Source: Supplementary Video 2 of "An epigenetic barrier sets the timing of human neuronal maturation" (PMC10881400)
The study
The authors make cortical neurons from human pluripotent stem cells so that they are born at about the same time, keep them in culture for months, and study how their form, activity and gene expression change with age and what sets the pace.

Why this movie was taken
It is part of the basic description of untreated neurons at different ages; a companion movie shows day 40. WA09 (H9)-derived neurons in a flat culture were infected at day 25 of differentiation with a lentivirus carrying the calcium sensor GCaMP6m (brighter when calcium rises) and filmed at day 70, without added drug or stimulus. One field of view, epi-fluorescence, 10× or 20× objective, 37 °C. Single channel in false colour: blue is low signal, through cyan, yellow and red to white for high. Stated interval about 200 ms, 800 frames, played at 20 frames/s; the file has only about 400 distinct frames. The printed clock, apparently min:s, runs from 00:00 to 03:13. No scale bar.

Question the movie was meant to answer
What spontaneous calcium activity, if any, do neurons of this age show, in single cells and across the field?

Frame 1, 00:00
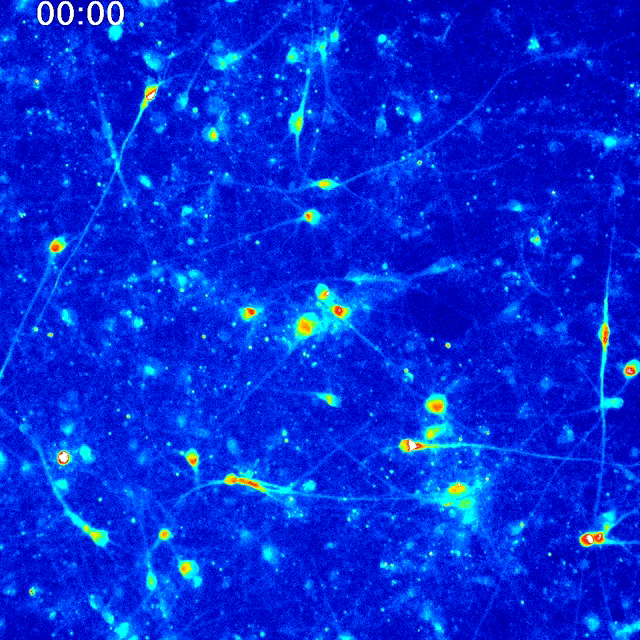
These are human cortical neurons at day 70, about six weeks after they received GCaMP6m, which brightens when calcium binds it. In a working neuron, an action potential opens voltage-gated calcium channels, calcium enters the soma and neurites, and pumps and exchangers clear it over the following second or so. Glutamate receptors and internal stores can add to the rise. If synapses link enough cells strongly enough, firing in a few can recruit many, so the recording asks whether these neurons fire spontaneously, and whether alone or together.

The culture already has neuronal form: spindle-shaped or tapered somata extend long, thin neurites, some crossing much of the field, and several somata sit in small clusters where processes meet. These contacts could carry synapses, but GCaMP cannot show that. Signal is high in a scattered minority of somata, while many others and most neurites are faint. That spread could reflect calcium level, but lentiviral dose and sensor expression also differ between cells, so one frame cannot say who is firing, or whether this is rest or the tail of an event. The very bright, rounded cell without visible processes may be unhealthy and calcium-loaded, or simply a strong expresser.

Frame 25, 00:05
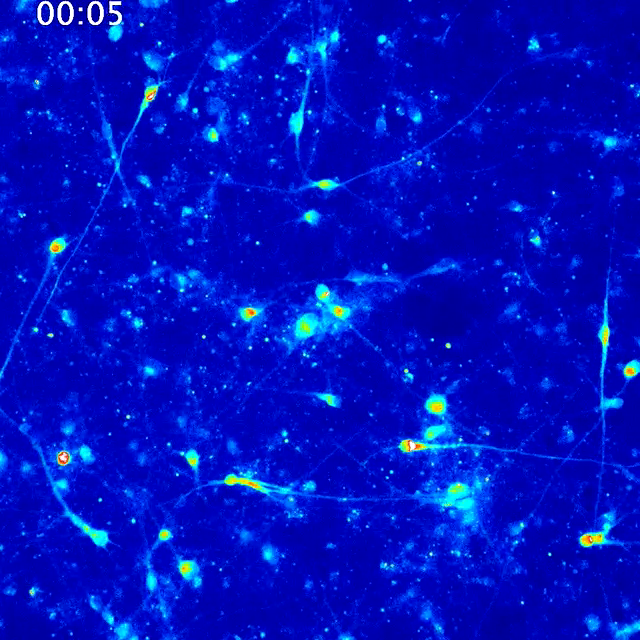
Many of these neurons fire together, which makes this a network event rather than isolated single-cell activity. Calcium first falls in many cells until about 00:02, so the recording opened on the tail of an earlier event; the diffuse haze over the first seconds may be optical. Near 00:02–00:03 calcium rises in a few widely separated places: the curved neuron at lower left, the cell at the right edge, and the lower-right cluster with its long neurite. About half a second later the central cluster, the tapered neurons above and the bipolar cell at right have joined, their neurites brightening too, and by 00:05 most have decayed. Separate early starters followed by wide recruitment within about a second suggest bursts spreading through excitatory synapses. They are probably glutamatergic, since AMPA/kainate and NMDA blockers reduce network events in other human stem-cell cortical cultures (PMC6868015), though no blocker tests that here. The decay reflects calcium clearance plus GCaMP6m's slow unbinding.

The rounded, process-free cell stays bright throughout, so it does not take part visibly.

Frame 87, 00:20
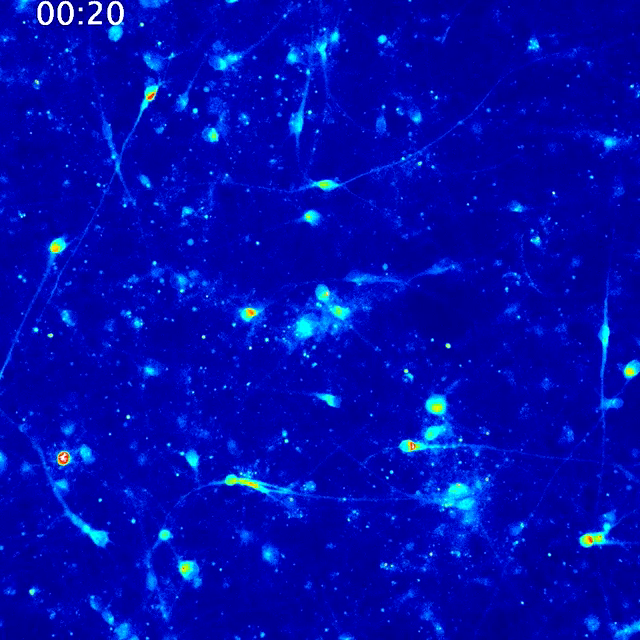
The network fires twice more, at about 00:09 and again at about 00:15, so bursts are coming every six to seven seconds, and the same cells lead each time. At 00:08 the curved neuron, the right-edge cell and the lower-right cluster fill their arbors while most others are only starting to rise; the central cluster, the tapered upper neurons and the bipolar cell are full about a second later. From low calcium at about 00:15 the same three rise first again, and neurites almost invisible at rest light up along their length, as expected if spikes open calcium channels there.

The repeated order suggests stable wiring, with the leaders either more excitable or more directly driven, perhaps by neurons outside the field. Because the leaders are far apart and rise nearly together, long axons explain this better than a slow cell-to-cell calcium wave, though the frame rate cannot resolve axonal conduction.

Thin neurites fade by about 00:17, probably because their high surface-to-volume ratio speeds clearance, while many somata take until 00:19–00:20. The quiet that follows probably reflects spent transmitter and calcium-activated potassium currents, neither measured here.

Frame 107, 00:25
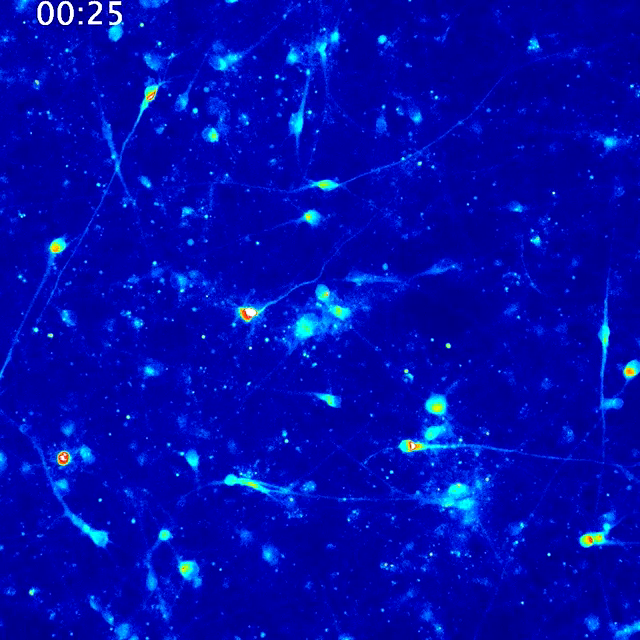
The network bursts again at about 00:21, six seconds after the last burst. The gaps so far are all about six to seven seconds, so the activity looks rhythmic, and whatever imposes the quiet lifts within that time. The curved neuron, right-edge cell and lower-right cluster again lead, with a tapered upper neuron already bright in the first frame of the burst. The central cluster and right-hand bipolar cell peak about a second later, supporting a largely preserved recruitment order.

What is new is a neuron acting out of step. The cell just left of the central cluster responds modestly to the burst, then jumps strongly around 00:23, as the others decay, and stays high to 00:25 with its long neurite lit. Because this second rise comes late, slow clearance alone cannot explain it; it probably fires a sustained train, though prolonged synaptic drive or store release could contribute. The neuron with the long horizontal neurite, just above the lower-right cluster, also clears slowly. These cells share network input, yet each keeps its own firing pattern.

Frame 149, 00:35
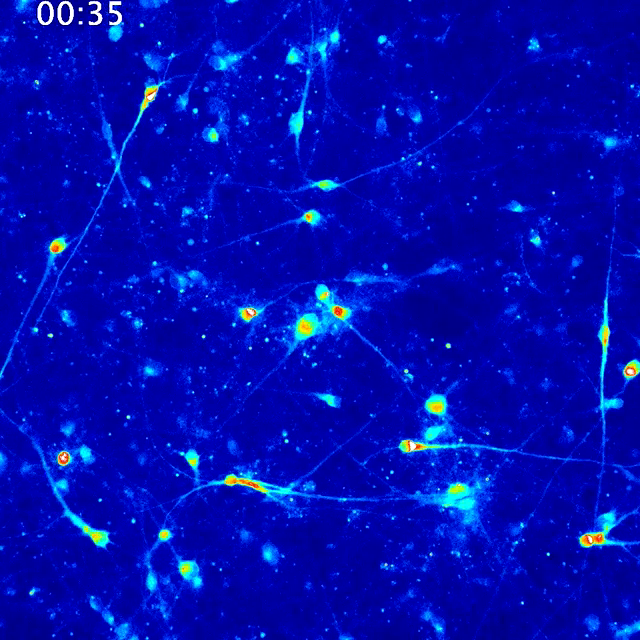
The network bursts twice more, at about 00:26 and 00:34, gaps of about five and then eight seconds, so the rhythm varies by a few seconds around six. At 00:33 calcium is still falling in most cells; then the lower-right cluster and right-edge cell light their somata and long neurites while the central cluster and bipolar cell remain low. The curved neuron is also rising, and about half a second later the others join. The neuron with the long horizontal neurite, just above the leading cluster, is a follower.

The decay also differs between cells: by 00:35 the leading cluster and curved neuron have dropped well off peak, while the bipolar cell and the pair at the lower-right margin remain high, consistent with later or longer firing.

The out-of-step cell beside the central cluster holds its plateau through the 00:26 burst to about 00:29, six seconds after its jump, and then declines slowly. It shows no clear rise with the 00:34 burst. It may be refractory or weakly driven, though a near-saturated signal could hide a small response.

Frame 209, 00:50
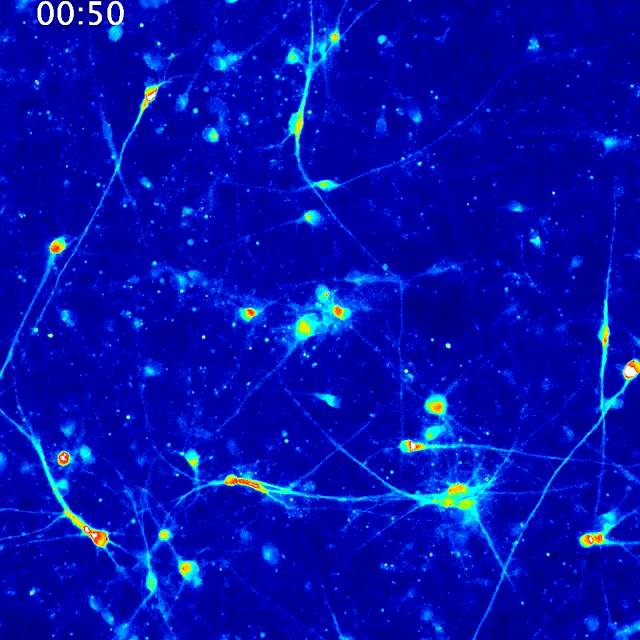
The network fires three more times, at about 00:39–00:40, 00:45 and 00:50, with five to six seconds between bursts, so the leaders recover fully enough within that time to recruit the field again. The quiet at 00:44 breaks within about a second as the curved neuron, right-edge cell and lower-right cluster brighten; a second or so later their neurites have faded while the large soma of the central cluster peaks. At 00:50 the leaders are bright again, down to fine processes radiating from the lower-right cluster, with that central soma still below its last peak.

The tapered neuron at upper middle rises about half a second after the leaders at 00:45, then falls as quickly as they do, so it is an early follower with a brief response. Brief signals in it and the leaders, against slower decay in other followers, suggest brief versus prolonged firing, though calcium buffering could differ too.

The out-of-step cell joins the burst at 00:40 strongly from a still-raised level, peaks later than its neighbours at about 00:42 with its long neurite lit, and declines over the next several seconds. It is therefore connected, but again fires longer than the network.

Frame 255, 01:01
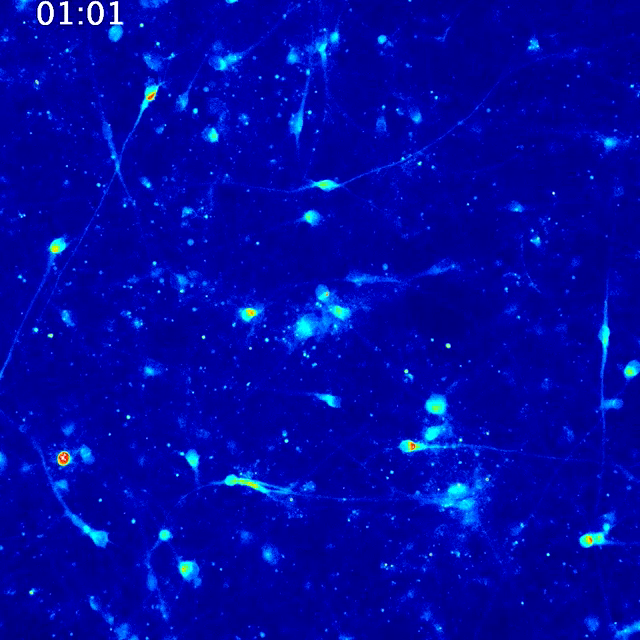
The network fires once more at about 00:55, five seconds after the last burst, and then falls quiet for the rest of this interval. The leaders' fine neurites are dark beforehand and fully lit at 00:55, so this is fresh firing rather than leftover signal from 00:50.

About one and a half seconds before it, at 00:54, the lower-right cluster acts alone: one of its somata and its fine radiating processes brighten for about a second while the curved neuron and right-edge cell stay low and no burst follows at once. A leading cell can therefore fire without recruiting the network, perhaps because the others have not yet recovered or because several leaders must fire together.

The leaders again end first: the right-edge cell and curved neuron drop sharply between 00:56 and 00:57, just as the bipolar cell and large central soma pass their peaks. The neuron with the long horizontal neurite and the upper-left tapered neuron stay raised until about 00:59, which fits longer firing or slower clearance. By 01:01 even these have declined. The wait of about six seconds is still within the range of earlier gaps, so it gives no sign of deeper fatigue.

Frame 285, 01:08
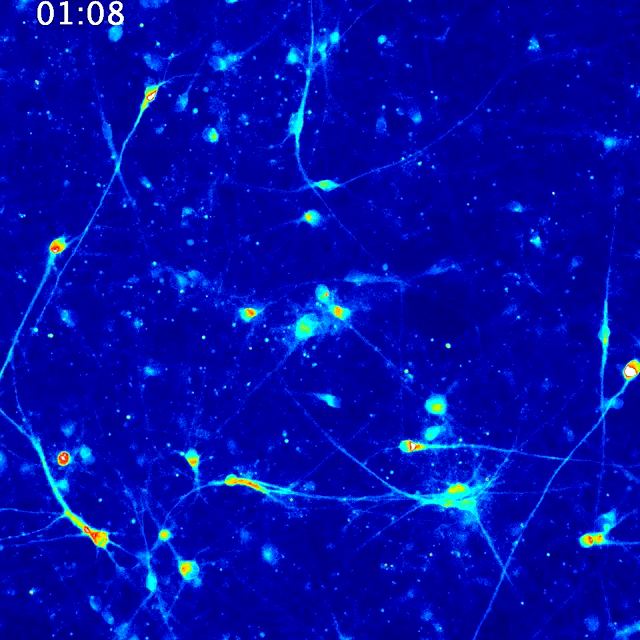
The network fires twice more, at about 01:02–01:03 and again at 01:08, keeping the five-to-eight-second spacing seen since the start. The cycle is therefore steady over the first minute, and nothing in it calls for a change in excitability.

By 01:03 the bipolar cell and large central soma are high, and by 01:05 most cells have cleared. The small round soma to the right of the curved neuron is slower: it stays raised at 01:05 while the curved neuron is back near baseline, consistent with longer firing or slower clearance.

At 01:08 the leaders go from quiet to bright within about a second, the curved neuron filling several fine branches and the right-edge cell a long neurite, while the bipolar cell remains low and the central soma only begins to rise. Such widespread filling suggests spikes invading the arbors, and this reach could help recruit distant cells.

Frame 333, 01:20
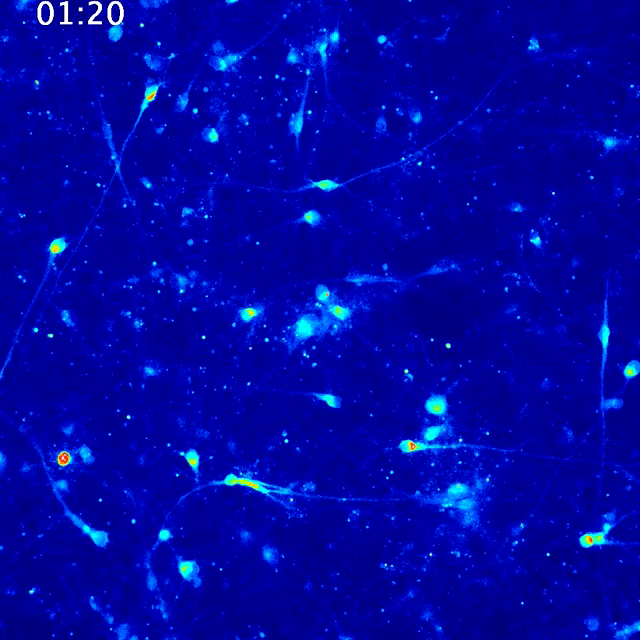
The network fires again at about 01:14, six seconds after the 01:08 burst, and then falls quiet. The leaders' arbors are fully lit at 01:14, while the bipolar cell and large central soma peak at 01:15, when the curved neuron and lower-right cluster are already dropping. A small soma beside the upper tapered neuron also peaks about a second late, so it joins the followers.

The right-edge cell shows that clearance differs within one neuron: its long neurite has largely faded by 01:15 while its soma is still near saturation, and the soma drops only over the next two seconds. This supports faster clearance in thin processes, although soma saturation may exaggerate the gap.

From 01:17 to 01:20 the horizontal-neurite neuron and lower-right marginal pair decline slowly, and no leader refires. Six seconds was enough for the last burst to follow, so recovery is probably well advanced and the network may be waiting for a trigger.

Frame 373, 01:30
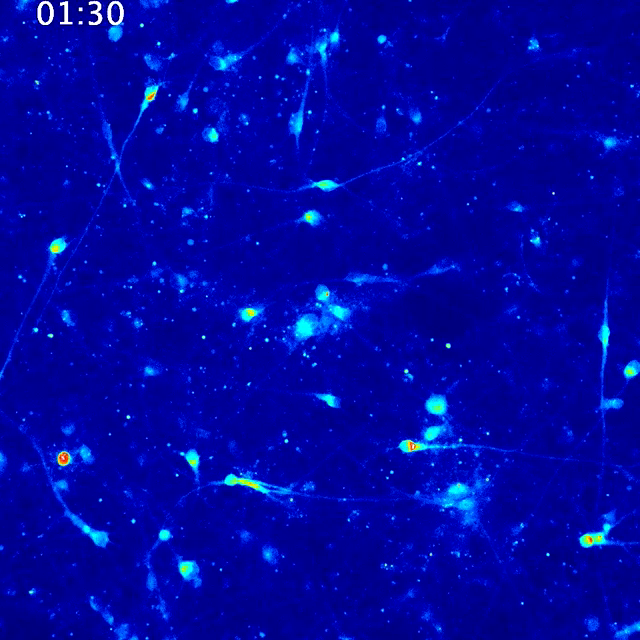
The network fires again at about 01:25, some ten seconds after the last burst. This is the longest wait so far, against five to eight seconds before, so one cycle has stretched or one ignition has failed. During it the leaders stay at baseline, while a few followers, such as the smaller soma of the central cluster, make small rises of their own; these do not spread.

The right-edge cell gives the first visible sign: at 01:24 its soma is slightly raised and its long thin neurite is faintly lit, while the lower-right cluster and curved neuron are still low. Under a second later the leaders' arbors and the upper tapered neuron are bright and many followers are rising. The right-edge cell may simply reach threshold first, but a neuron outside the field could drive it, so this does not make it the pacemaker.

The bipolar cell peaks after the lower-right cluster, as before. The out-of-step cell beside the central cluster joins, brightest near 01:26, about two seconds after onset, as it has joined several earlier bursts. The horizontal-neurite neuron clears slowest, and no new burst has begun by 01:30. The leaders' peaks are not clearly larger after the long rest, so six seconds already allows nearly full recovery.

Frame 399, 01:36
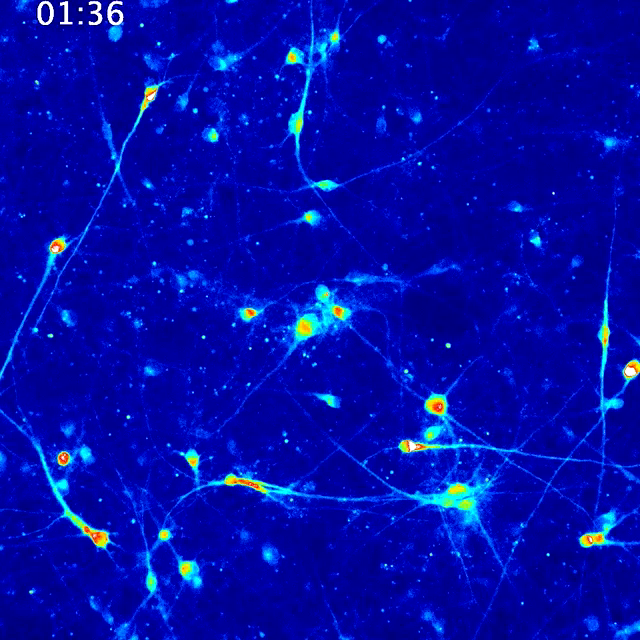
The network fires twice more, at about 01:31 and 01:36, so five-to-six-second spacing returns after a single long gap. The long wait was therefore an isolated exception rather than a change in the rhythm.

The large round soma above the horizontal-neurite neuron is an early follower: at each onset it is still partly raised when the leaders' arbors are full, peaks about half a second later, and has dropped well by 01:32. The same crossing neurites fill both times, indicating that the bursts reuse largely the same arbors. By 01:32 most of these are dim, while the bipolar cell and central somata stay high and the horizontal-neurite neuron declines over several seconds. No leader is strongly raised at 01:35, so the right-edge cell's earlier head start is not clearly repeated at this sampling.

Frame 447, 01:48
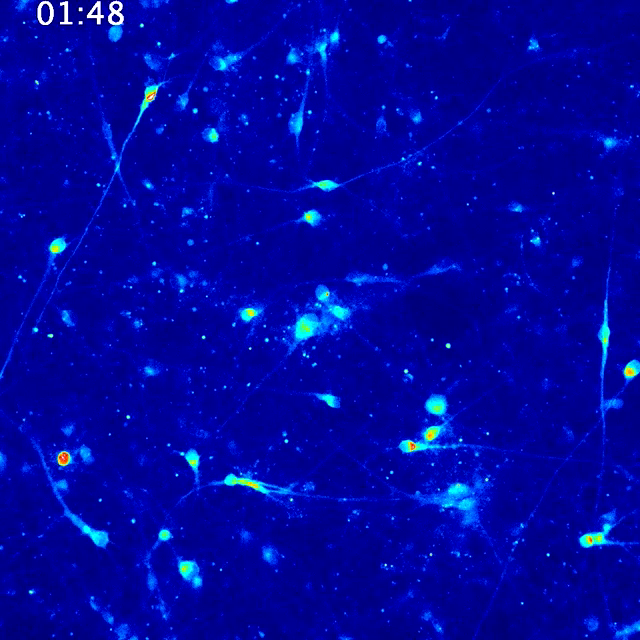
The network fires again at about 01:42, roughly six seconds after the last burst, and by 01:46 one neuron is firing on its own. The small cell between the large round soma and the horizontal-neurite neuron barely changes during the burst, then rises within about a second as its neighbours decay, its thin process lighting, and is still high at 01:48. Spikes not shared by the network would explain this, though a local synaptic input or store release is possible. It is a second follower acting out of step, so shared bursts do not account for all activity here.

The large round soma is still low at 01:42, when the leaders' arbors are already lit, and peaks under a second later, again as an early follower.

At 01:48 the right-edge cell and the lower-right marginal pair have just risen, the right-edge neurite lighting, while the curved neuron and lower-right cluster stay low. As at 01:24, this may be the start of the next burst, and it suggests the pair is recruited early and decays slowly.

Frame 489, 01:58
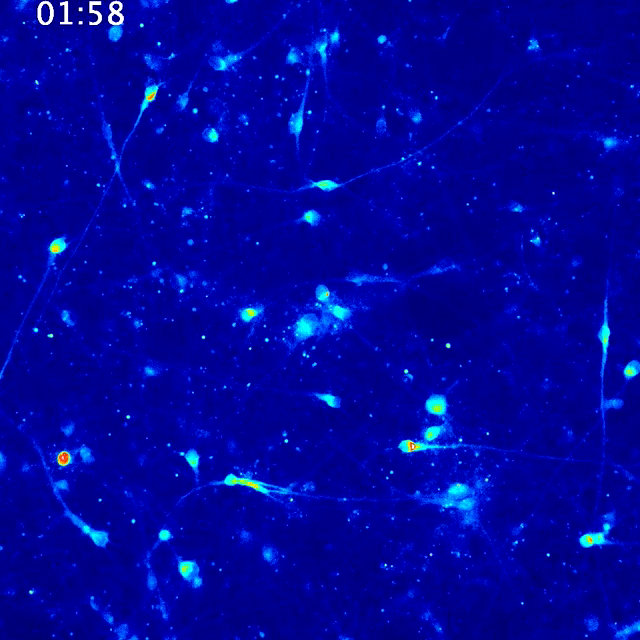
The network fires two full bursts, at about 01:48 and 01:53, five seconds apart. The first grows directly out of the partial rise seen in the right-edge cell and marginal pair: under a second later the curved neuron and lower-right cluster have filled their arbors and the followers are rising. The right-edge cell's early signal was therefore a true ignition, as at 01:24.

At 01:53 the curved neuron, right-edge cell and lower-right cluster fill their arbors while the bipolar cell stays low. The large round soma, bipolar cell and central somata follow within a second. A thin process linking the round soma to the central cluster stays lit after the leaders' arbors fade, so it probably belongs to these followers. The lower-right marginal pair starts early but peaks with the followers.

The small cell beside the round soma keeps falling from its solitary rise through the 01:48 burst, reaches near baseline by 01:52 and barely responds to the 01:53 burst, suggesting weak network input. No new burst begins by 01:58.

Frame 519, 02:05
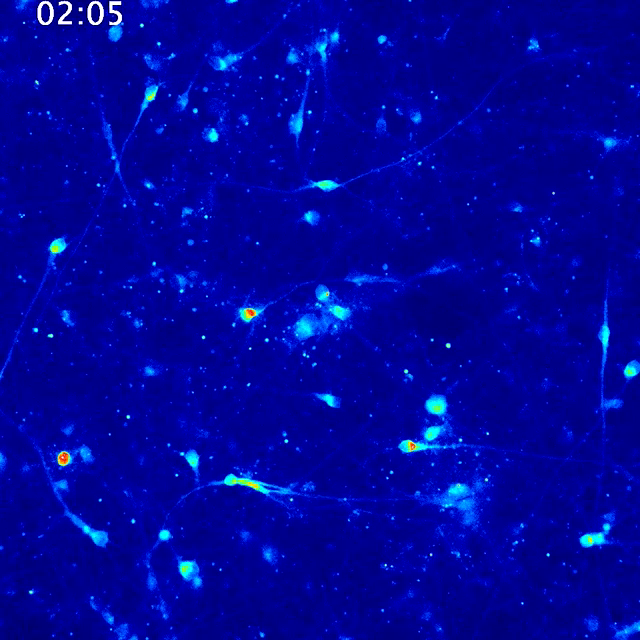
The network fires again at about 01:59, five seconds after the 01:53 burst, keeping the usual spacing. By 02:00 the curved neuron and lower-right cluster have lost most of their calcium, while the bipolar cell, central somata and lower-right marginal pair stay high. The process between the round soma and central cluster again outlasts the leaders' arbors, supporting its assignment to followers. The small cell beside the round soma responds more than in the 01:53 burst, so its weak network input is not fixed.

The out-of-step cell beside the central cluster then goes its own way again. It brightens modestly with the burst, eases by 02:02, rises again by about 02:03 and is still high at 02:05, with its long neurite lit past the cluster. A renewed rise while its neighbours clear points to fresh, probably sustained firing, so its late activity at 00:23 was not a one-off.

At 02:05 the leaders' somata and arbors are all at their resting level, so nothing in their calcium yet announces the next burst.

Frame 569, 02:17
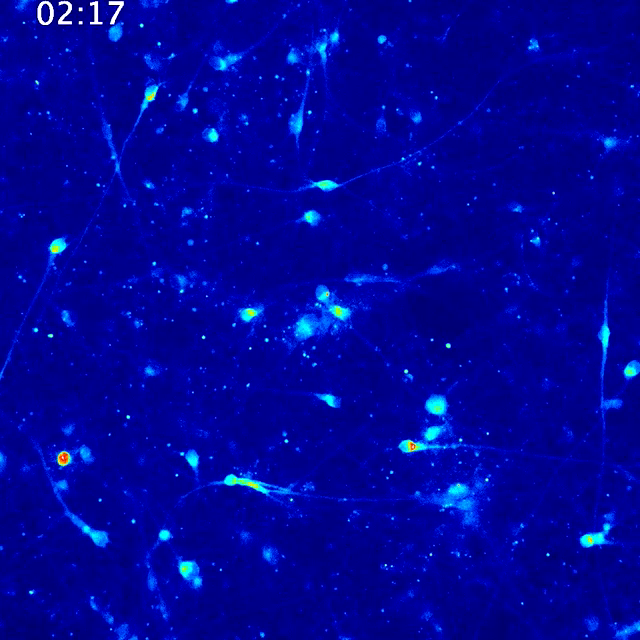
The network fires twice, at about 02:06 and again at 02:11–02:12, then settles without a new burst by 02:17. The 02:06 burst comes about seven seconds after 01:59 and ignites within half a second from leaders that were at rest. At 02:12 the curved neuron and lower-right cluster light their arbors; the curved neuron's main process loses about 70% of its rise within a second, near what a slow sensor allows, so its firing probably stops abruptly. The bipolar cell and horizontal-neurite neuron peak as those leaders fall and then decline over several seconds, more slowly than the same sensor reports in the leaders; continued spiking or slower calcium clearance must add to it.

The out-of-step cell beside the central cluster carries its solo rise into the 02:06 burst, peaks with it, then falls and responds only weakly at 02:12. Its own firing may have left it less excitable, though at 00:40 it joined strongly while still raised, so this is uncertain. The small cell beside the round soma rises clearly but late at 02:06, peaking at 02:07, then barely responds at 02:12, so its input varies from burst to burst.

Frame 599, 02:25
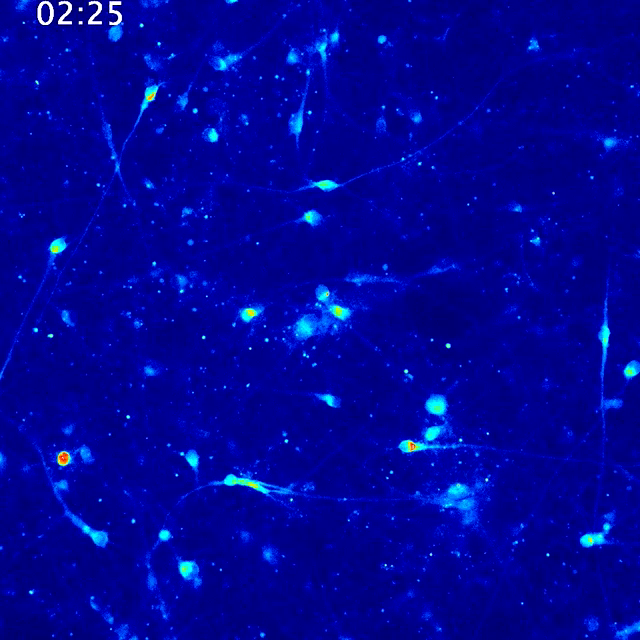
The network fires again, igniting near 02:18, about seven seconds after the last burst, and this time the onset is caught. The lower-right cluster fills its fine radiating processes, the curved neuron brightens and the right-edge cell rises slightly, while the bipolar cell, large round soma and horizontal-neurite neuron remain near their resting levels. The cluster's neurites light more obviously than its somata, as expected if spikes raise calcium fastest in thin processes. By 02:20 the followers are near peak, with long neurites filled.

Two cells rise before the leaders. The smaller right-hand soma of the central cluster climbs from about 02:17, and the out-of-step cell, with its neurite, brightens about half a second before the leaders. They may be part of the ignition, or fire on their own just ahead of it; timing alone cannot tell.

The tapered upper-middle neuron is still low at 02:18, peaks at 02:19 and is largely cleared by 02:21, so it fires briefly without being among the first; speed of clearance alone does not identify a leader. The lower-right marginal pair also joins only with the followers here. The bipolar cell takes until about 02:25 to recover, when the leaders are still at rest.

